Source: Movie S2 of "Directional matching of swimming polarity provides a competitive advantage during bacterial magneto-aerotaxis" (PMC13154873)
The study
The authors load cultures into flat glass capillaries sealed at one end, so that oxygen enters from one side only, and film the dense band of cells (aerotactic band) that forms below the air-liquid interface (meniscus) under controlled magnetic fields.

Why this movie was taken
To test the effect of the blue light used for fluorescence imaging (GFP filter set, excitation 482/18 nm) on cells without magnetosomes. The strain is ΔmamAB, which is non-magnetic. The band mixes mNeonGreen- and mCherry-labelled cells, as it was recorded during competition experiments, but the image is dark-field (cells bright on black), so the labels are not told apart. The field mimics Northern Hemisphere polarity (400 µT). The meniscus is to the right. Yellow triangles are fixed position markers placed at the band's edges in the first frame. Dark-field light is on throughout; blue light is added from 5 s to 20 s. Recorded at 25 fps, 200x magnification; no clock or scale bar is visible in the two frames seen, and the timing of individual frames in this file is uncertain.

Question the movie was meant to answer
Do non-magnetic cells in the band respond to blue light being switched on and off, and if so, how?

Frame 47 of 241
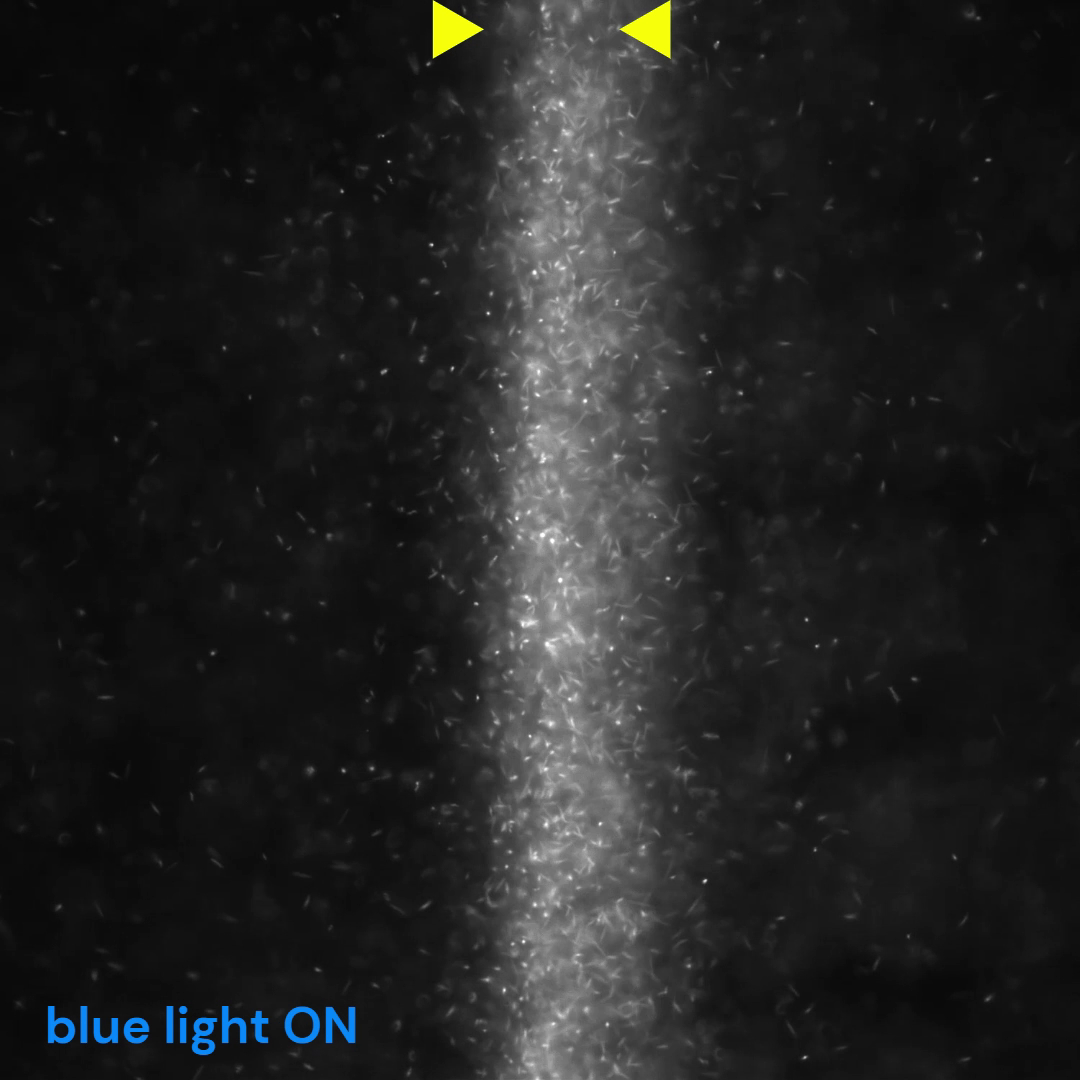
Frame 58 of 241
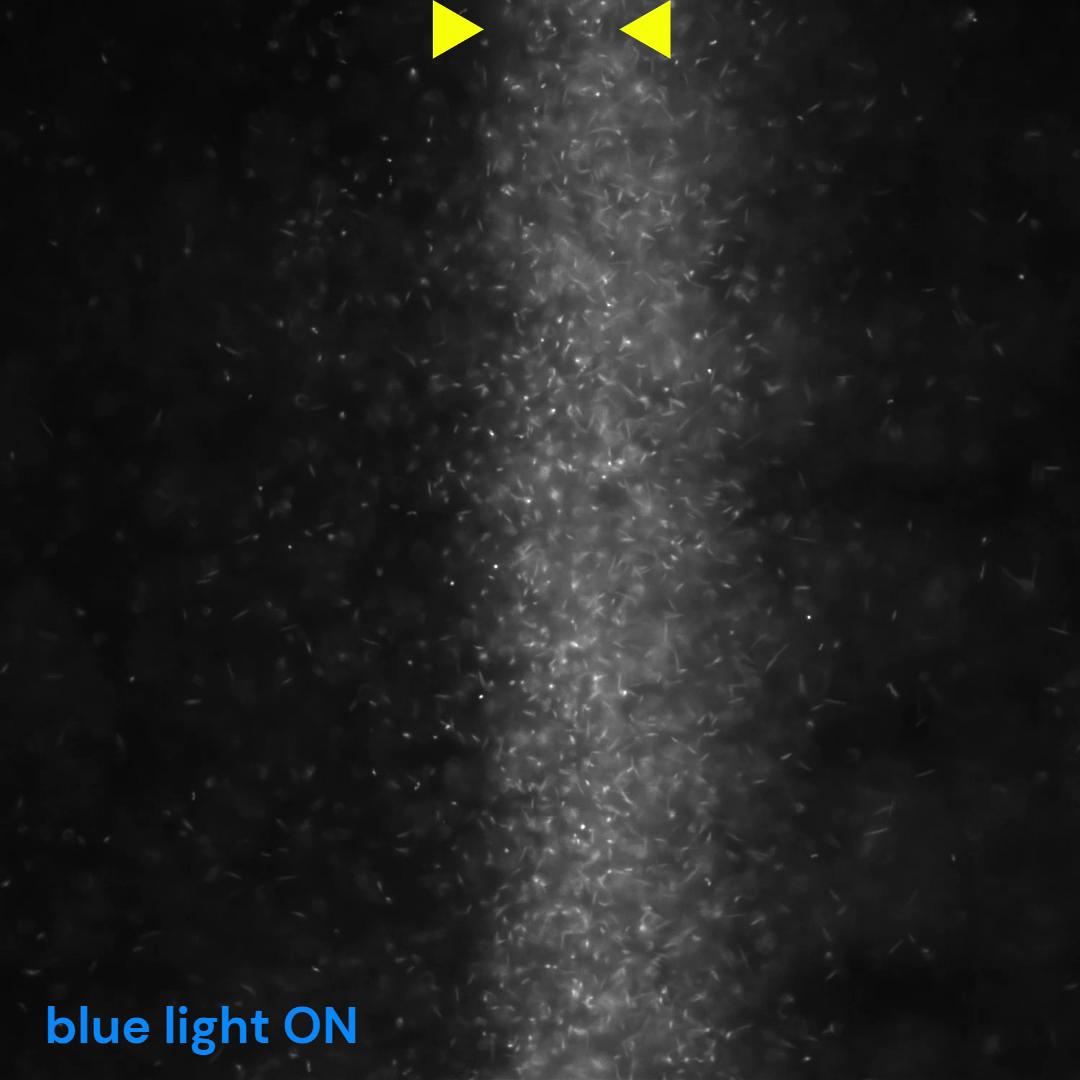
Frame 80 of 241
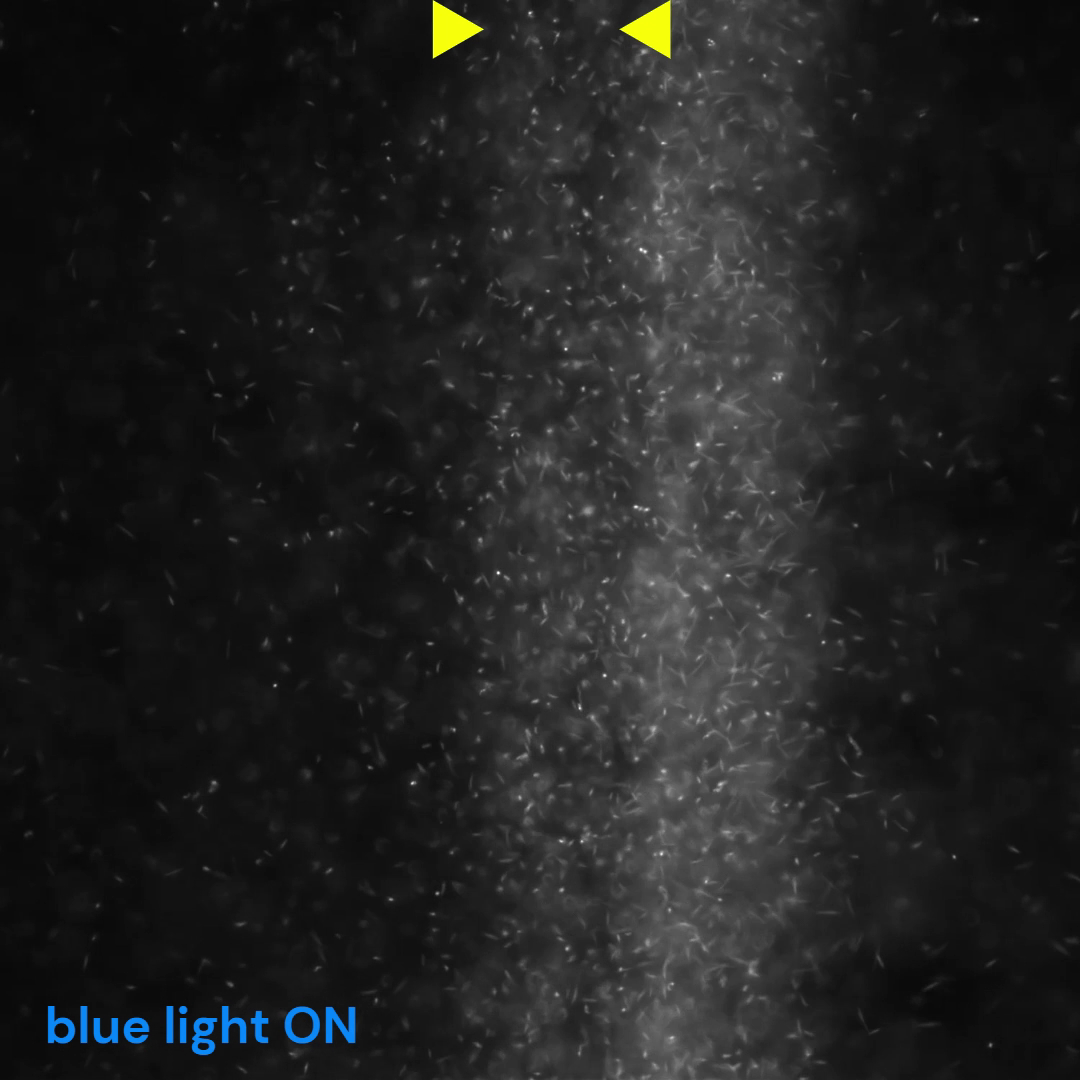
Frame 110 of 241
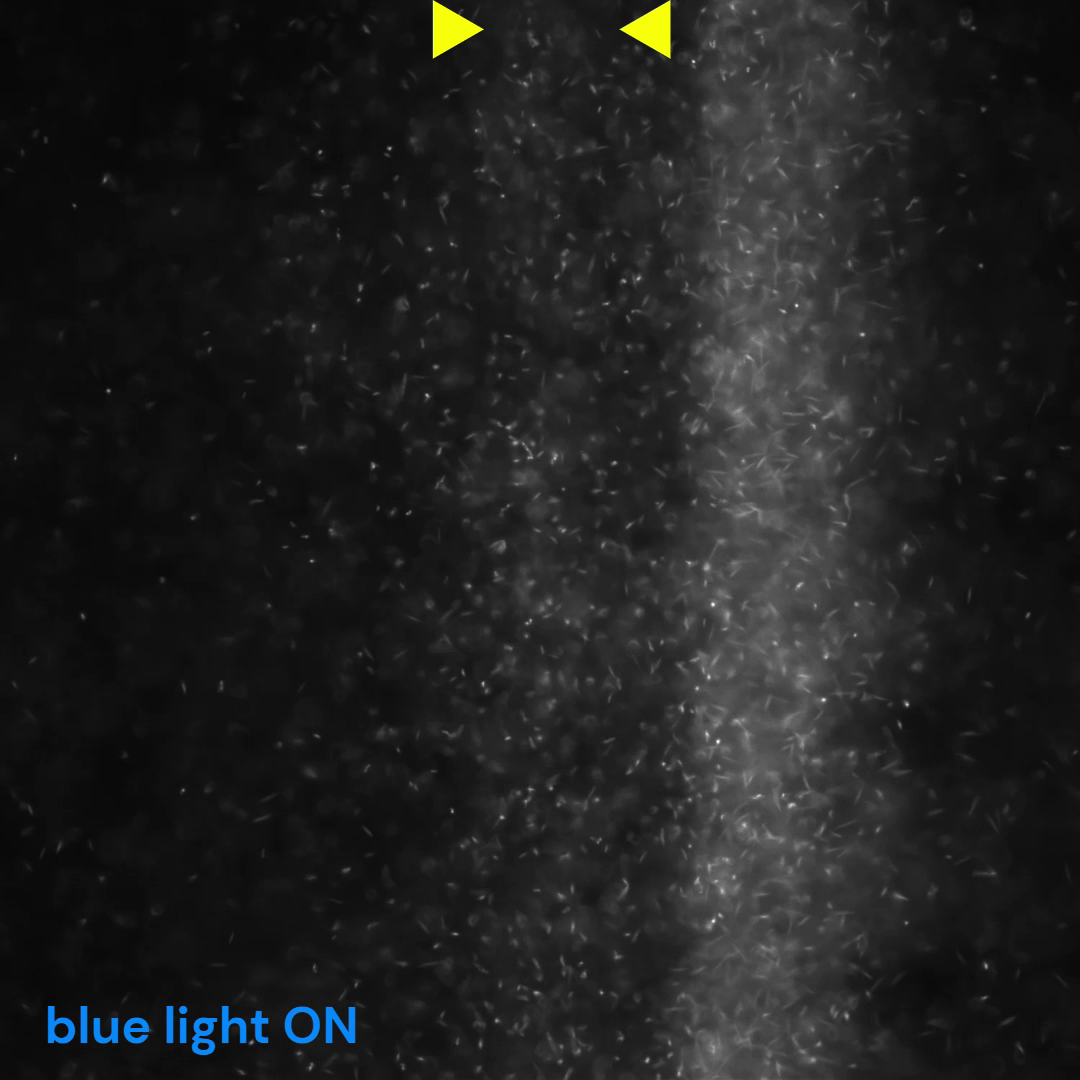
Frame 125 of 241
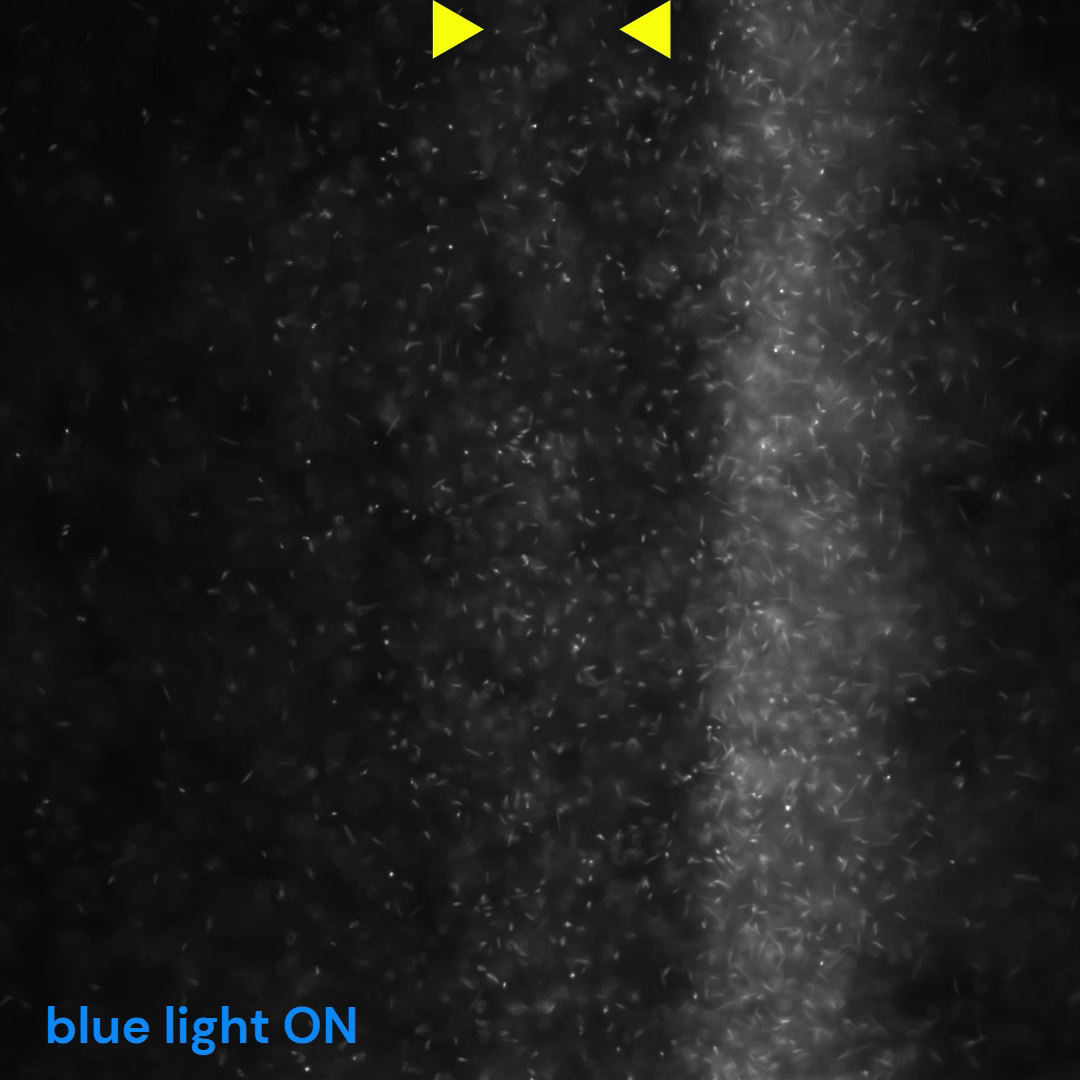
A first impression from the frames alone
The band splits in two under blue light. Seen: the broadened layer develops a crowded front and a sparser group at the old site, with a thinning gap between them by about frames 83-103. A uniform shift in oxygen preference should move one continuous layer. Inference: either the cells differ in light response, or collective feedback is at work. The first cells to move up could intercept oxygen, leaving those behind in water too anoxic to guide or power them, while the front sharpens itself as in travelling chemotactic bands. The notes describe the left-behind group but not a respiration-driven split of identical cells.

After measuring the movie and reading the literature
Slower cells lag when light moves a band
In one movie, blue light drives a dense layer of bacteria toward air while a shrinking group of slower-moving cells lags at the old site for several seconds, so the layer briefly looks split; why these cells lag was not tested.

Before the light, these non-magnetic bacteria form one narrow layer. Under blue light most move toward the air and regroup; a minority remains at the old site. The question is whether the layer really becomes two and why.

It does, briefly, in this one movie. A minimum between old site and front opens at frames 76-80, is deepest around frames 116-132 and is gone by about 171; it appears in 4 of 4 vertical quarters and after removing tilt. It is shallow, about 5 grey levels beside a front of 84. The rear group never grows. It fades from 48% of the original peak at 4 s to 12% at 14.5 s and 1% at 28 s. 'A fading remnant' is a better name than 'a second band'.

The decisive tests for the cause cannot be run here: the file holds about five distinct images a second, the labels are not separated, and oxygen and density were not varied. What can be seen is that the remnant moves more slowly than the front: about half its detected cells stay within 5 px between images, against a quarter in the front, even when the front is the less crowded. They still rearrange within about two seconds.

My best account, at about 45%, is sorting: quick cells leave, slow or weakly responding ones lag. Slow cells were probably already there, since only 32-38% of real remnant cells injected into the dense band could be recovered. But several measurements do not favour it. Counts of slow cells rose from 87-123 to 135-138 just after light-on; cells outside the band were slow even before light; and the remnant emptied faster again after light-off. Slowing in place, through oxygen shading by the front, therefore stays open at about 20%. Some remnant cells also spread away from the air, so the response is not wholly one-way.

Generality is poor. Of the 2 other blue-light movies, wild-type S1 leaves only 3-5% and unlabelled S4 shows nothing visible, though it is a weak test. S2 is the only blue movie with mixed labels, so a label effect also remains possible.

The paper reports the shift, partial reversal and late dispersal, as a collective, unidirectional movement; Fig 7 shows wild type. I found no mention of a remnant. Weak performers falling behind moving bands are known in E. coli. This is a real but single, shallow, short-lived instance of a known kind, chiefly a caution against treating the band as one uniform responder.

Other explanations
1. Oxygen shading: leading cells strand or slow those behind (first reader's feedback idea), ~20%. For: points a-c above. Against: nothing decisive; the remnant shrinks rather than building up, and S1 moves further with little residue. No oxygen or density test is possible here.
2. Label difference (mNeonGreen absorbs blue), ~15%. For: S2 is the only blue movie with mixed labels and the only clear remnant (1 of 1; 0 of 2 others). Against, weakly: no fixed half is left behind (residue 12% at light-off, 1% at 28 s). The light-off brightness step scaled similarly at old site and front (~0.07 and ~0.10 after a 6-level offset), and per-cell ratios across light-off (136 old-site/left, 77 front) were no broader in kind than controls; but whether this camera path detects mNeonGreen is unknown, so inconclusive.
3. Blue-light damage slowing some cells, ~5%. Front cells receive the same light and stay fast.
4. Wall-adjacent or other depth layer, ~10%. Capillary is 0.1 mm deep, one focal plane; not testable.
5. Optical or averaging artefact, ~2%: 4 of 4 quarters, detilt, persistence after light-off. The rest is unassigned.

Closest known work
Nearest: PMC5988668 (opened, passages): E. coli cells of differing chemotactic ability sort within a moving band and weak ones fall off the back. Same: a moving band sheds weak performers. What is left as new: a remnant after a blue-light step in an aerotactic band of M. gryphiswaldense, seen once, cause untested.
PMC4077765 (opened): M. gryphiswaldense aerotactic bands with oxygen imaging; several moving or merging bands under a perpendicular field. Same organism and multiple bands; no light step, longer time scale.
PMC6525433 (opened): Azospirillum aerotaxis model; band place depends on density and oxygen consumption; one speed for all cells, no split in the passages read.
PMC12442639 (opened): oxygen-threshold receptor in M. gryphiswaldense; no light-driven split in the passages read.
Abstract only: PMC5199129, PMC8563000, PMC6532209. Ten searches showed no light-driven splitting of a magnetotactic band; only the openly licensed literature is searchable.

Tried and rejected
Single-peaked after correction: rejected. Wholly immotile remnant: rejected, pattern decorrelates in ~2 s. Label tests: inconclusive.
Drift of slow-linked cells, px per unique frame (linker misses fast swimmers): old site +0.33 +/- 0.05 at frames 50-62 (toward the meniscus), +0.06 +/- 0.04 at 76-100, +0.03 +/- 0.05 at 100-124, +0.04 +/- 0.06 at 140-165, +0.34 +/- 0.07 after ~200; front +0.58, +0.37, +0.38 in light, -0.12 and -0.21 after. So early old-site slow cells did drift the right way, later ones did not, which fits sorting but also slowing. Left wing drifted away from the meniscus (-0.28 at frames 76-100, -0.51 at 140-165, -0.34 after ~200) and its signal rose from 4.2-4.8 to 7.4-7.7, still 6.5 near the end: part of the remnant spreads to the anoxic side, against a purely one-way response. The front's total signal falls after light-off, so brightness is not a strict cell count. A check failed on a variable name and was rerun as a check. Corrected from my first version: the slow-cell count was said not to rise (it did, to 135-138), injection recovery was 32-38%, not 35-40%, and the early old-site drift and faster loss after light-off were underreported.

